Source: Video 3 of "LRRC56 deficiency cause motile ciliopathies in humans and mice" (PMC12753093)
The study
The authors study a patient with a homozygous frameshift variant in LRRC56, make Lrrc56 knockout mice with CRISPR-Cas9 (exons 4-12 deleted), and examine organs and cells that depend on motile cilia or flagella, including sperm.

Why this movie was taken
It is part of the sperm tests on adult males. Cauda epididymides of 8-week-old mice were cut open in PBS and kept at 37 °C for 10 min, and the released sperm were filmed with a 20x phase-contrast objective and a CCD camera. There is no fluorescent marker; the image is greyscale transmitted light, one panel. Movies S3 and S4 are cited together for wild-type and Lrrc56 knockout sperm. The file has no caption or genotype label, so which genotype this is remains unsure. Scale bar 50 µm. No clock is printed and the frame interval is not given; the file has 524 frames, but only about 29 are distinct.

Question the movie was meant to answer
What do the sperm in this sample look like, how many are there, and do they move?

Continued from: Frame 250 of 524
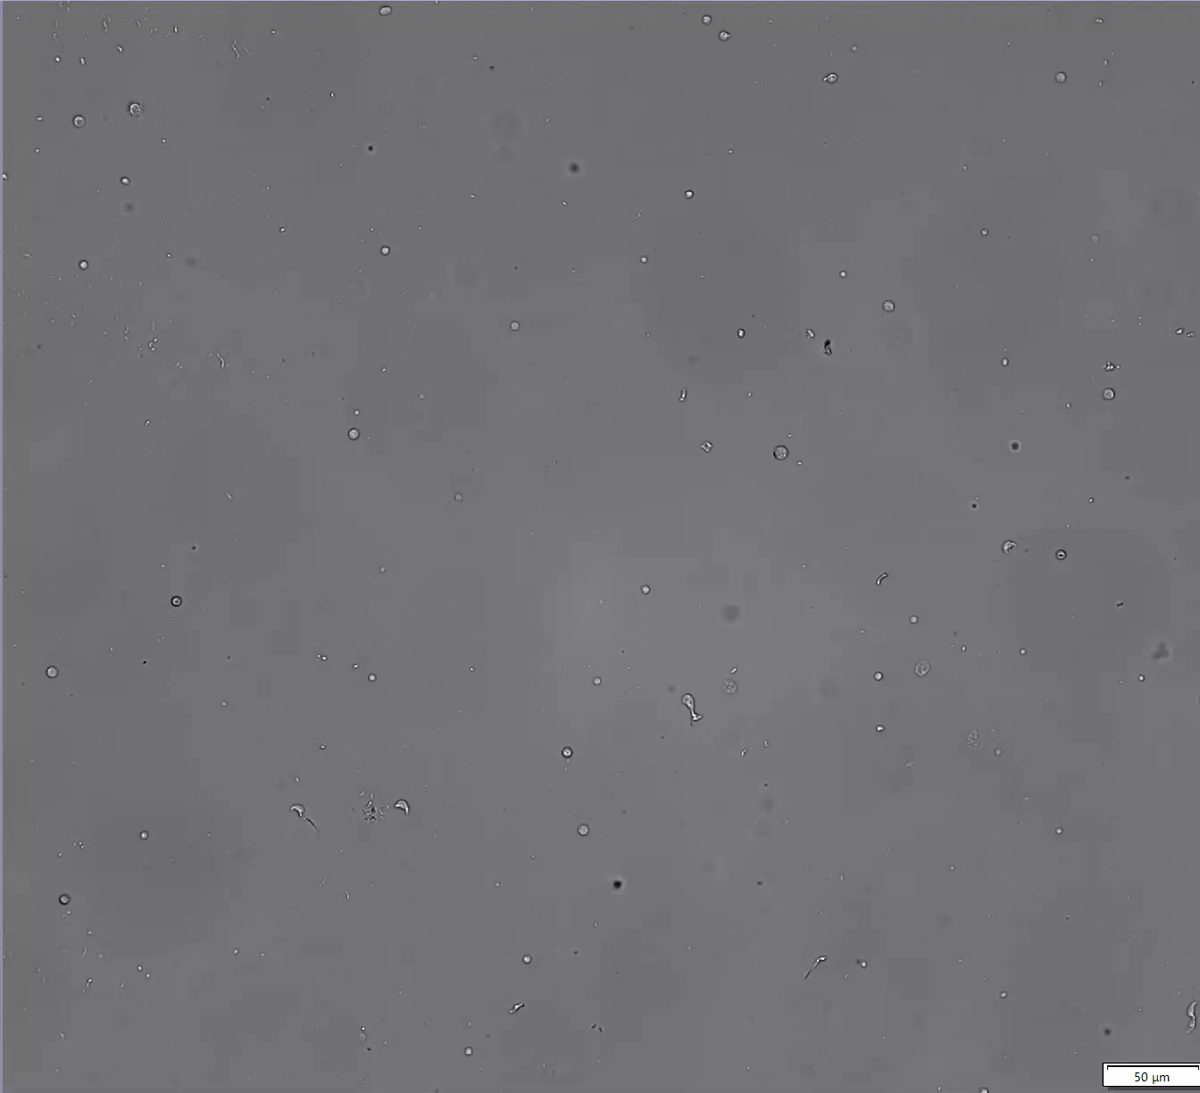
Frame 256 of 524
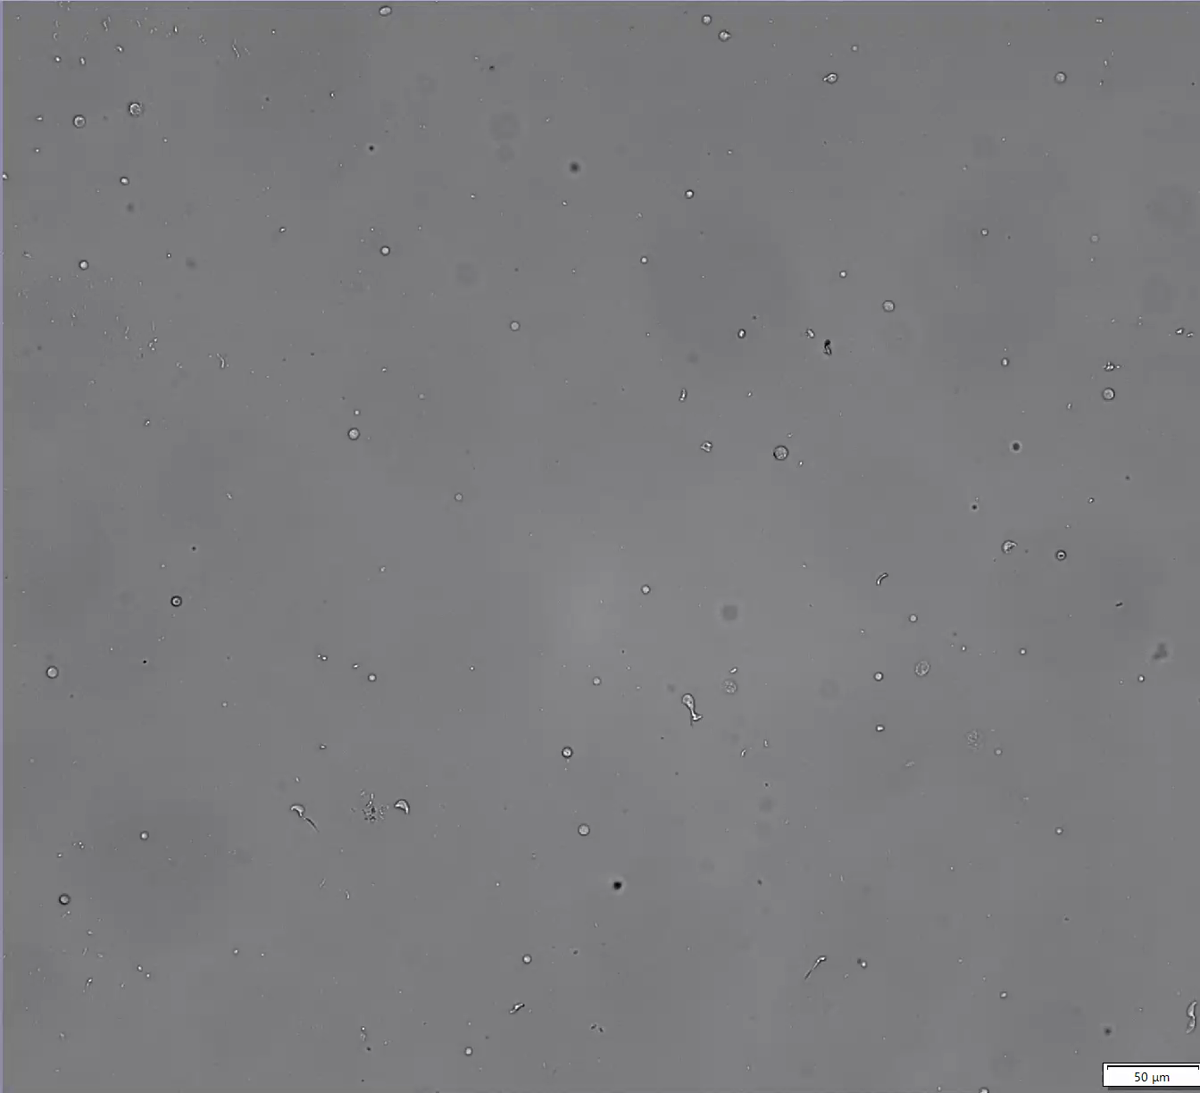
The sperm did not visibly change: the stage is still, and the crescent with the kinked filament, the bare crescent, the knobbed body and the slender hooked cell keep their places, head angles and bends. Round bodies stay put too, and the brightening affects cells and medium alike, so it is lighting.

What this adds is persistence. The kinked filament has now held the same bend through several rests and a fast stage sweep, so the kink is probably a fixed feature of the tail and not one phase of a beat. A misassembled or partly broken axoneme could hold such a bend. So could a dead sperm, because in other work axonemes deprived of ATP lock in rigor, with dynein gripping the doublets. Sticking to the glass is also possible. Stillness alone therefore does not show that the dynein arms are missing, and a weak, intermittent twitch could still be missed.

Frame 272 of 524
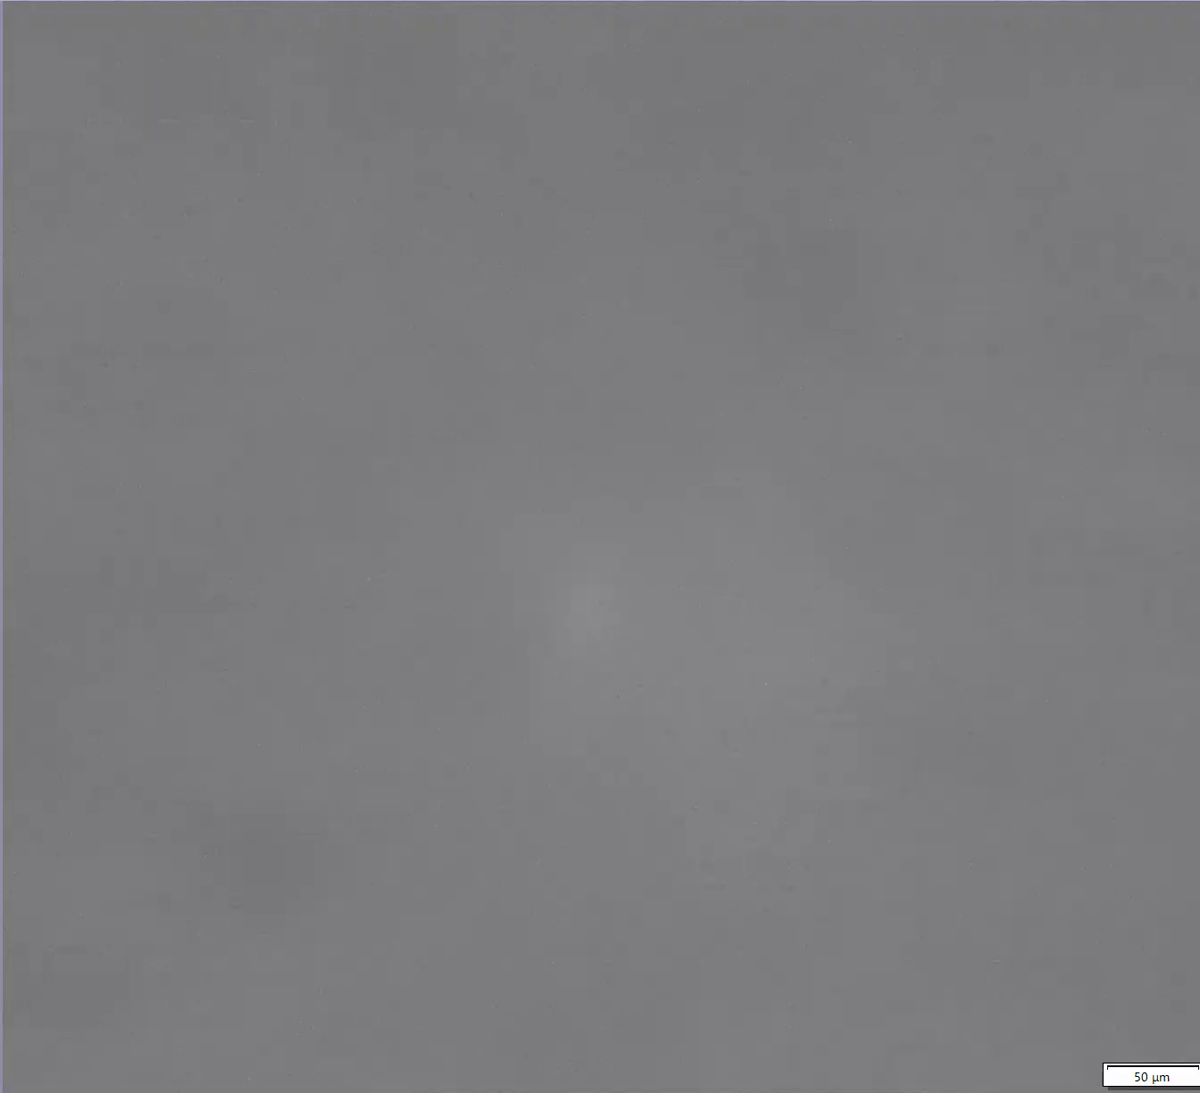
Most sperm did not visibly change before the view was lost. The crescent with the kinked filament, the bare crescent and the knobbed body keep their bends and head angles, with no sign of dynein-driven bending. Two tiny rods, each only a few micrometres long, do turn through a clear angle: one beside a pale granular cell, the other free in the medium. The slender hooked cell turns too, but only by about six degrees, while its head shifts by under a micrometre and the cell looks slightly longer, as if it were tipping into the focal plane. The motion is slow and one-way, so passive tumbling explains it better than a beat, although a slow unbending is not excluded. This cell at least is probably not held firmly to the glass, which makes its lack of swimming more telling.

The rods were probably tumbled by thermal motion. For rods this size, that typically takes about a second or longer, so a normally beating tail would probably have had time for several cycles. Attachment to the glass for the unmoving cells, cell death or motor failure could still explain the stillness.

All cells and debris then disappear together, which is no biological event such as lysis or swimming away. A fast stage sweep like the earlier one is most likely, though loss of focus would look similar. This blank field says nothing about sperm number or motility.

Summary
A mouse sperm swims when ATP-powered dynein arms slide the doublets of its 9+2 axoneme, sending bends down a tail of about 110-120 µm. No sign of this system working appeared here. From frame 1, the cauda sample held few sperm, most spanning only 15-35 µm and the longest about 40 µm, with tapering, looped or lumpy tails among more numerous round bodies. Through the rests at frames 1-51, 70-81, 106-130 and 163-185, the hooked cell and the looped cell kept their bends and head angles while tiny particles jittered and a dark rod tumbled. The large displacements (frames 66, 100, 143-163, 197-205 and 243), mostly 110-145 µm, were stage moves shared by cells and debris. New areas were similarly poor in sperm, and from frame 205 they included a bare crescent and another with a kinked filament, which held its bend through frames 211-271. One slender hooked cell turned slowly and in one direction, by roughly 15 degrees between frames 163 and 271, more like passive tumbling than a beat. The loss of all cells at frame 272 was a stage sweep, because the same crescents, filament and knobbed body reappear unchanged about 210 µm further on by frame 292. A later long rest (frames 403-486) again shows short or lumpy tails with fixed bends. Failed tail assembly is a plausible cause; breakage and death remain possible, as does sticking to the glass for most cells.

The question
The movie answers mostly. The sperm look abnormal: short, bent, looped or apparently tailless, with no full-length tail confirmed (frames 1, 81, 106, 205-211). They are scarce, around ten recognisable in the first field and few in those added later, although no dilution is given, so a concentration cannot be calculated. None swims or visibly beats when the stage is still (frames 1-51, 70-81, 106-130, 211-228, 250-271). The image refreshes only about every five frames and the timing is unknown, so weak or intermittent twitches could be missed, and blurred or blank views (frames 150, 272) cannot be used for morphology or fine motility. The companion sperm movie gives a contrast: it holds dozens of sperm with long, smoothly tapering tails, some of which clearly change place and shape. Its heads look about half as large beside the same printed bar, so lengths and densities cannot be compared directly. The picture here fits Lrrc56 knockout sperm much better than healthy wild type, and an independent Lrrc56 knockout had about 30% of the wild-type epididymal sperm count, with absent, short, coiled or bent tails, disorganised axonemes and loss of dynein-arm markers (PMC11832119). Without a label the movie proves neither genotype nor mechanism.

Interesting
1. Head and tail development seem uncoupled: the best-resolved sperm has a near-normal hooked head of about 8 µm, then a lumpy neck and a thin tail of only 18-20 µm (frame 81). Tail elongation may fail while head shaping continues. Moderate confidence, from few cells. Test with acetylated-tubulin, outer-arm dynein and head staining of testis and epididymal sperm, plus electron microscopy of spermatids.

2. The neck may be weak: lumps, bare crescents and a kinked filament barely meeting its crescent (frames 106, 205-271) suggest breakage or poor head-tail coupling. Low to moderate confidence, because release could cause this. Test by counting heads and tails in epididymis fixed in place, and by electron microscopy of the neck.

3. Round bodies, mostly 3-7 µm across, outnumber sperm (frames 1-271). They may be germ cells shed early, residual cytoplasm or blood cells. High confidence in their abundance, low in their identity. Test with DNA, acrosome-lectin, germ-cell and blood-cell markers, and with testis histology beside wild-type littermates.

